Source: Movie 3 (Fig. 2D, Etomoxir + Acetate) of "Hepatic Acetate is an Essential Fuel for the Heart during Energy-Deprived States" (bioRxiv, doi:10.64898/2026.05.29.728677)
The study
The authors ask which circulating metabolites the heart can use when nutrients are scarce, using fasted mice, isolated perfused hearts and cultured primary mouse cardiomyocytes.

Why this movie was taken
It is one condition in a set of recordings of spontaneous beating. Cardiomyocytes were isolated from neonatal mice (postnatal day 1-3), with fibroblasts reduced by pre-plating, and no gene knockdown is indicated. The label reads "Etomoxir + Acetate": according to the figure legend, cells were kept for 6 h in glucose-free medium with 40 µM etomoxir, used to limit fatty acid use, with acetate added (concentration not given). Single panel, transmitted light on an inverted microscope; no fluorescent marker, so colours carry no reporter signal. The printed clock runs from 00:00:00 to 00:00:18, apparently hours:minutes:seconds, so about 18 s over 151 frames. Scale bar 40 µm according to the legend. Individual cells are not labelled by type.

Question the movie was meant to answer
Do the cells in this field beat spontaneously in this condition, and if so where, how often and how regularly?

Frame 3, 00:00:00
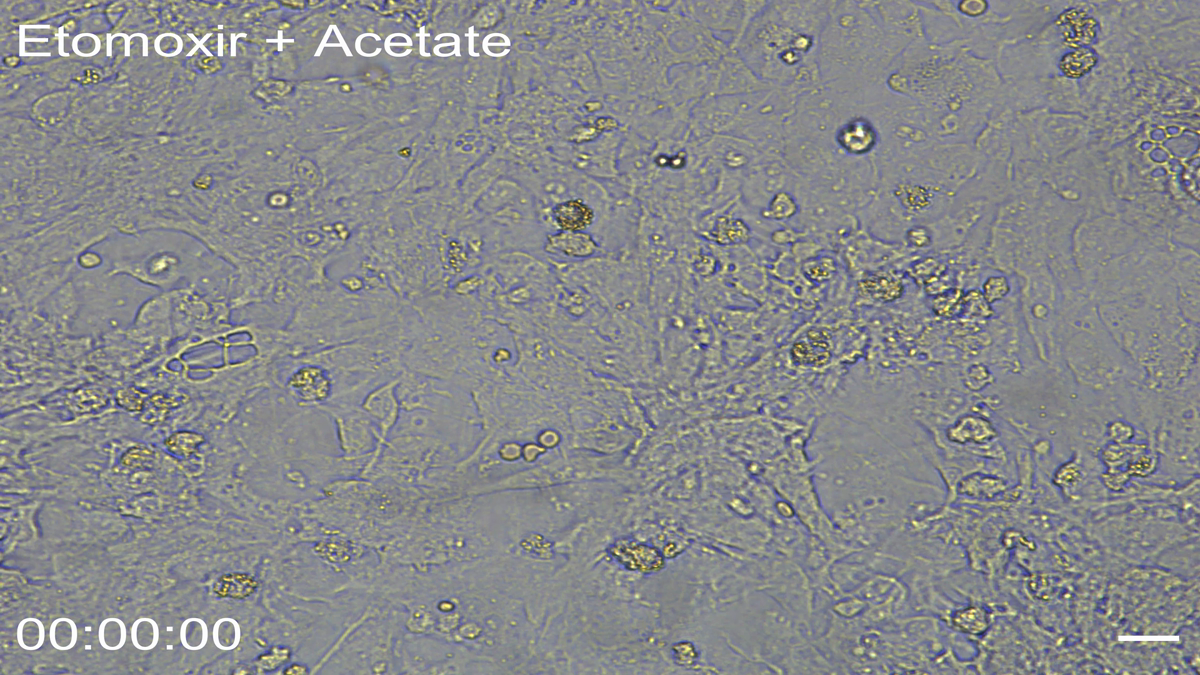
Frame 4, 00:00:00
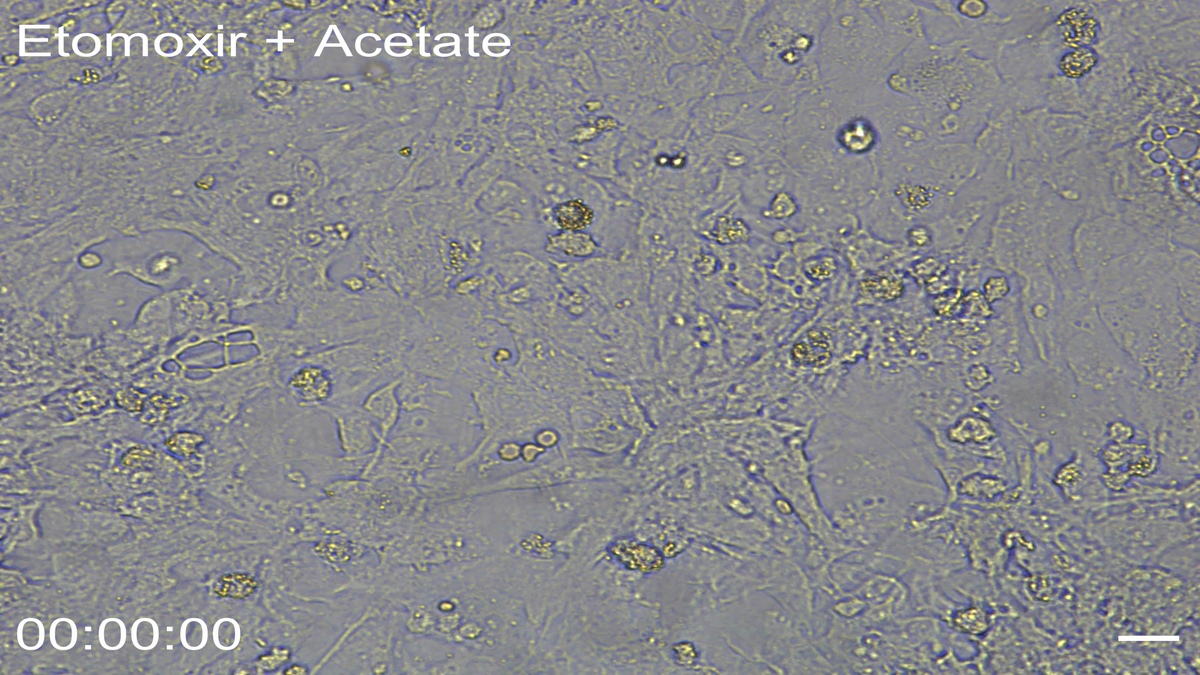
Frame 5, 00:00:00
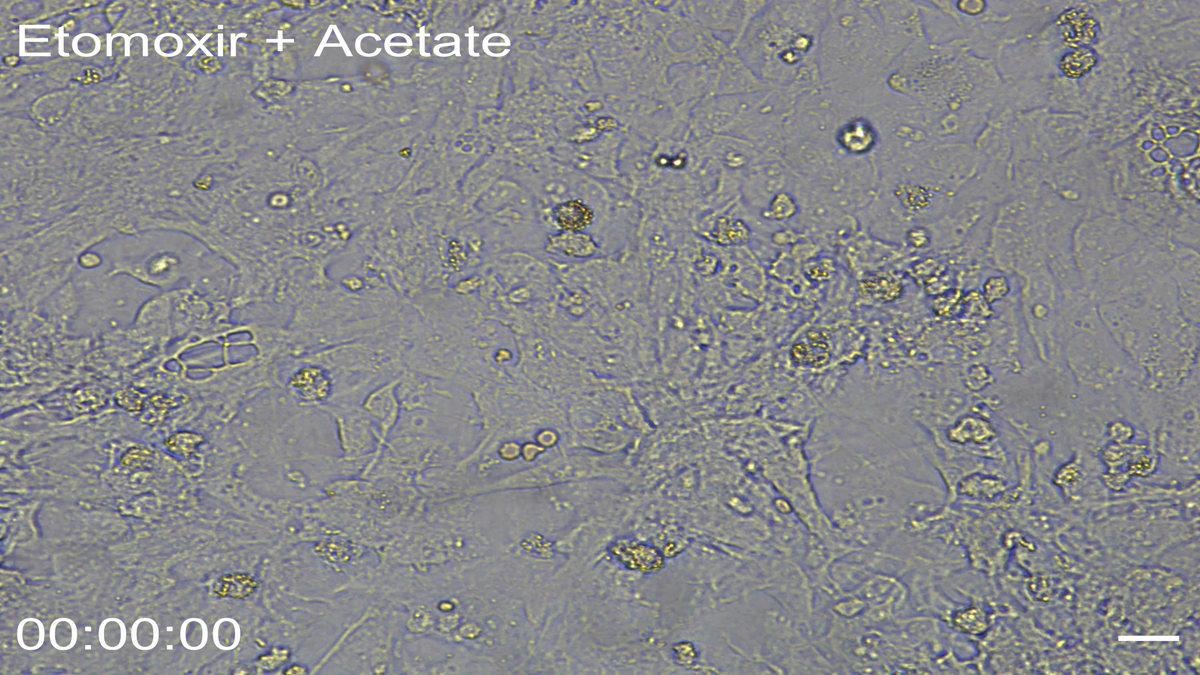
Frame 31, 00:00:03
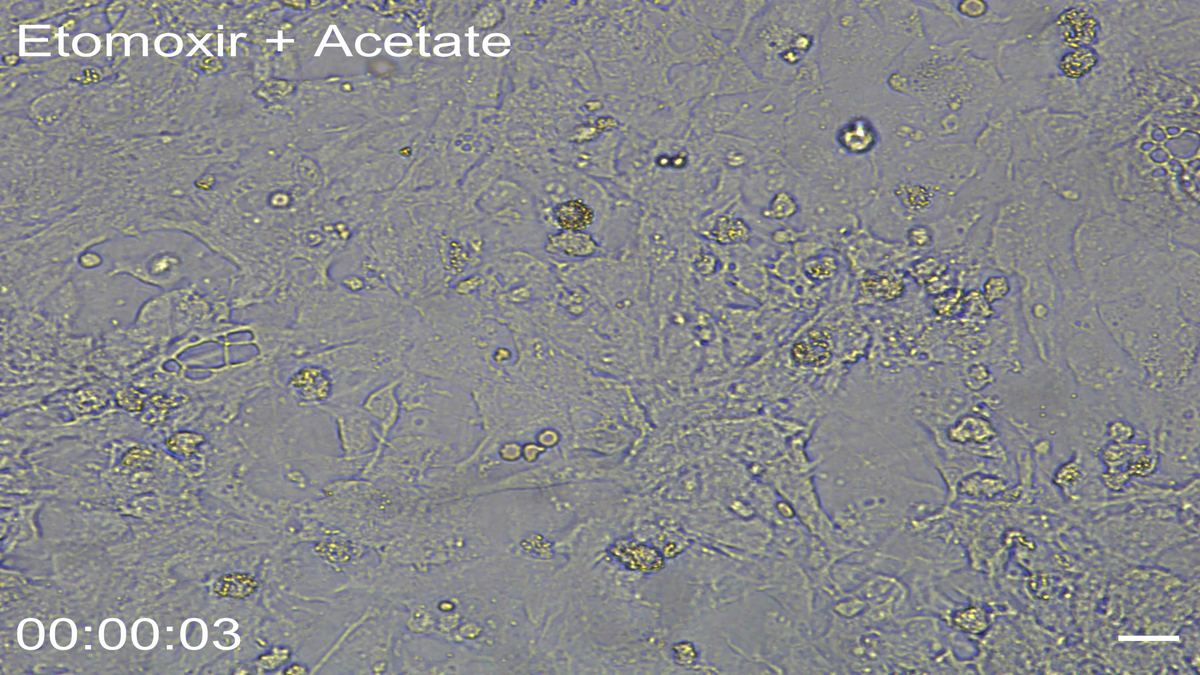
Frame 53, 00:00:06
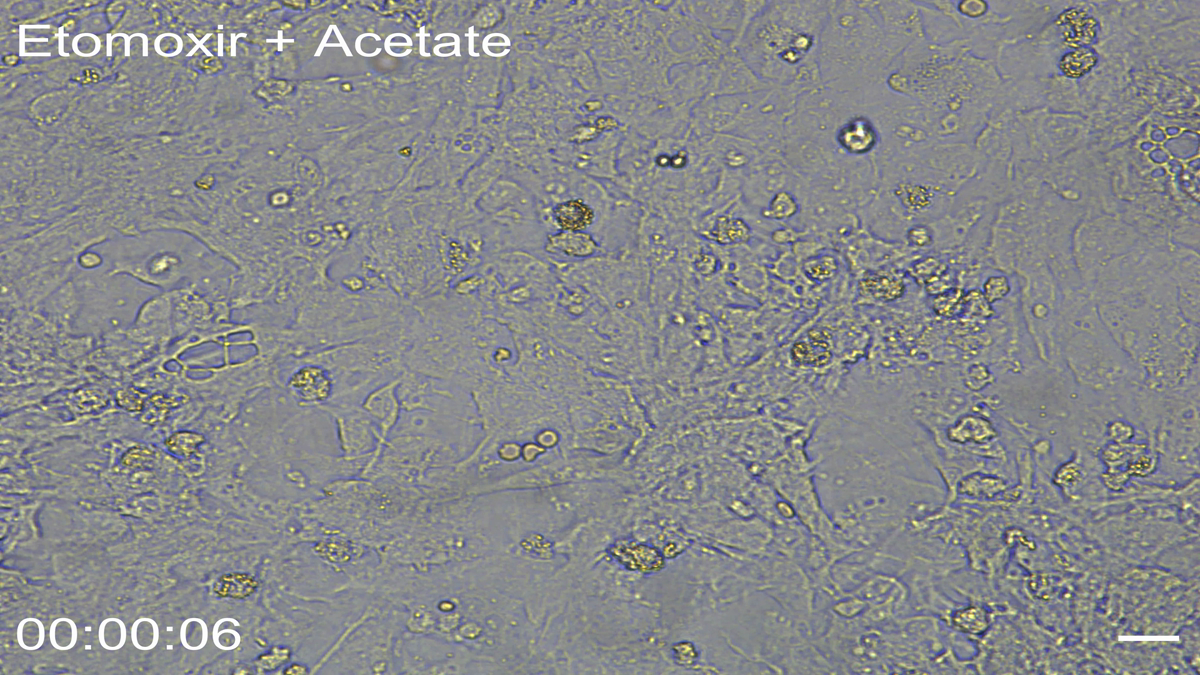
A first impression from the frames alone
One dropped beat in the upper and left myocytes while the lower sheet contracts. A little after 4 s the lower central and lower-right cells shorten by about 60-100% of their usual amount. Most upper and left cells show only 10-40%, wait about 1 s (two usual intervals), then rejoin one-to-one. In other coupled heart cell sheets a single dropped response with later recovery is typical of intermittent conduction block at a weakly coupled or refractory junction, so the sheet probably has a conduction bottleneck between the lower pacing side and the rest. Failed calcium release in excited cells is the main alternative. It happened only once in about 40 beats, so its link to fuel limitation is open.

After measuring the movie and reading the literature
Some heartbeats fail to cross the cell sheet
In two sheets of mouse heart cells fed acetate, 1 of 39 and 2 of 43 beats appeared in the lower part of the field but not in the upper part, which rejoined at the next beat, as if a signal had failed to cross; the cause was not tested.

The first reader saw one dropped beat in the upper and left cells while the lower sheet contracted. It is real: 1 of 39 lower beats. At frame 36 the lower right shortens fully and the lower centre nearly so, but motion falls to about a fifth in the centre-right cluster and a tenth in the upper sheet, which stays quiet through frames 34-39 and returns at 40. Raw image differences agree, a separate detector finds only this event, and a contraction of the observed width cannot hide between frames.

The mechanism is less certain. No voltage, calcium or coupling test exists here, and no glucose movie is slow enough to serve as a control. The most direct test that could be run came out against the idea of cells still recovering: the upper cells had exactly the median recovery time before the failed beat, and 18 shorter recoveries were followed by a normal beat. Nor was the central contraction clearly weaker.

What remains is a simpler picture. The lower right leads in 34 of 38 matched beats, the failed beat fades along the usual order, and the upper gap equals two lower intervals with the delay preserved. The upper delay lengthens after short intervals more than sampling alone would give, but the centre-right cluster shows no significant trend. A wave that occasionally fails to spread into the upper sheet fits best. A regional failure of calcium release, or a local beat from a second pacemaker, is not excluded. The lower right loses its lead for 4 beats, and shifting start sites are well described in such cultures.

Does it repeat? Movie 8, a second etomoxir plus acetate field (control knockdown cells), shows the same in 2 of 43 lower beats. The same upper area is silent both times, while the other 41 beats leave at most 14% of upper tiles silent. These two are less secure: each lower beat was caught in one frame, and the stricter detector missed both. The faster movies, glucose included, cannot be tested because the detector fires from aliasing. Both usable movies contain acetate, so nothing can be said about fuel.

The paper plots mean beat rates and does not mention such failures in culture. Conduction block in unevenly or heavily loaded heart-cell sheets is already known. This is a sound but ordinary example of regional dropped beats, seen in two fields, with its cause open.

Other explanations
(1) Excited cells that failed to release calcium or shorten: about 15%. Against: one connected region, recovery in phase. Not excluded. (2) Two loosely coupled pacemaking regions, the lower firing an extra or local beat: about 17%. For: leading site changes in 4 of 38 beats; Movie 8 frame 55 comes only 2 frames after frame 53, where the usual interval is about 3. Against: in the main movie the gap is two lower intervals with the delay kept. (3) Upper contraction hidden between frames, or processing artefact: about 3% for the main event, higher for Movie 8, where beats are faster. (4) Effect of fuel limitation or acetate: not testable here; both usable movies carry acetate and no glucose movie can serve as control.

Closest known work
Nearest opened: PMC9541716 (passages): murine ventricular cultures whose start site switches abruptly and whose intervals are irregular. Same: species, spontaneous beating, shifting lead site. Differs: electrode recording; no dropped regional beat in the passages read. PMC4585316 (passages): cites uneven connexin 43 leading to irregular wavefronts and conduction block, expects fibroblast coupling to cause block, saw none itself; paced strands. PMC10920281 (passages): myofibroblasts coupled through pores slow conduction in neonatal rat sheets, and heavy load abolished excitation; cites complex spontaneous rhythms in cardiac culture. Same: conduction impaired by coupling; differs: no isolated dropped beats in the passages read. PMC4452796 (passages): rat sheets with several activation sites. PMC5644204 (opened, no match). Abstract only: PMC7904933. Intermittent block at weak junctions is established knowledge. Left as new: only its occurrence in these two acetate-fed cultures.

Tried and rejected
Duplicate frames: none; a missing frame would hit all regions. Hidden contraction between frames: rejected for the main movie. Short preceding interval or short recovery: rejected. Progressive lengthening: not seen. Weaker centre: not established. Rate-dependent delay in the centre-right cluster: not significant. Cluster test and silent-patch test in fast movies: fire on aliasing, not used. Apparent lower-sheet silence at the end of Movie 8: largely baseline; a local-rest measure shows lower beats at 126 and 129. One run gave no output and was rerun. Searches found no closer match. Changed since the first draft: Movie 8 is now counted as a repeat, and the refractory idea is more firmly rejected.

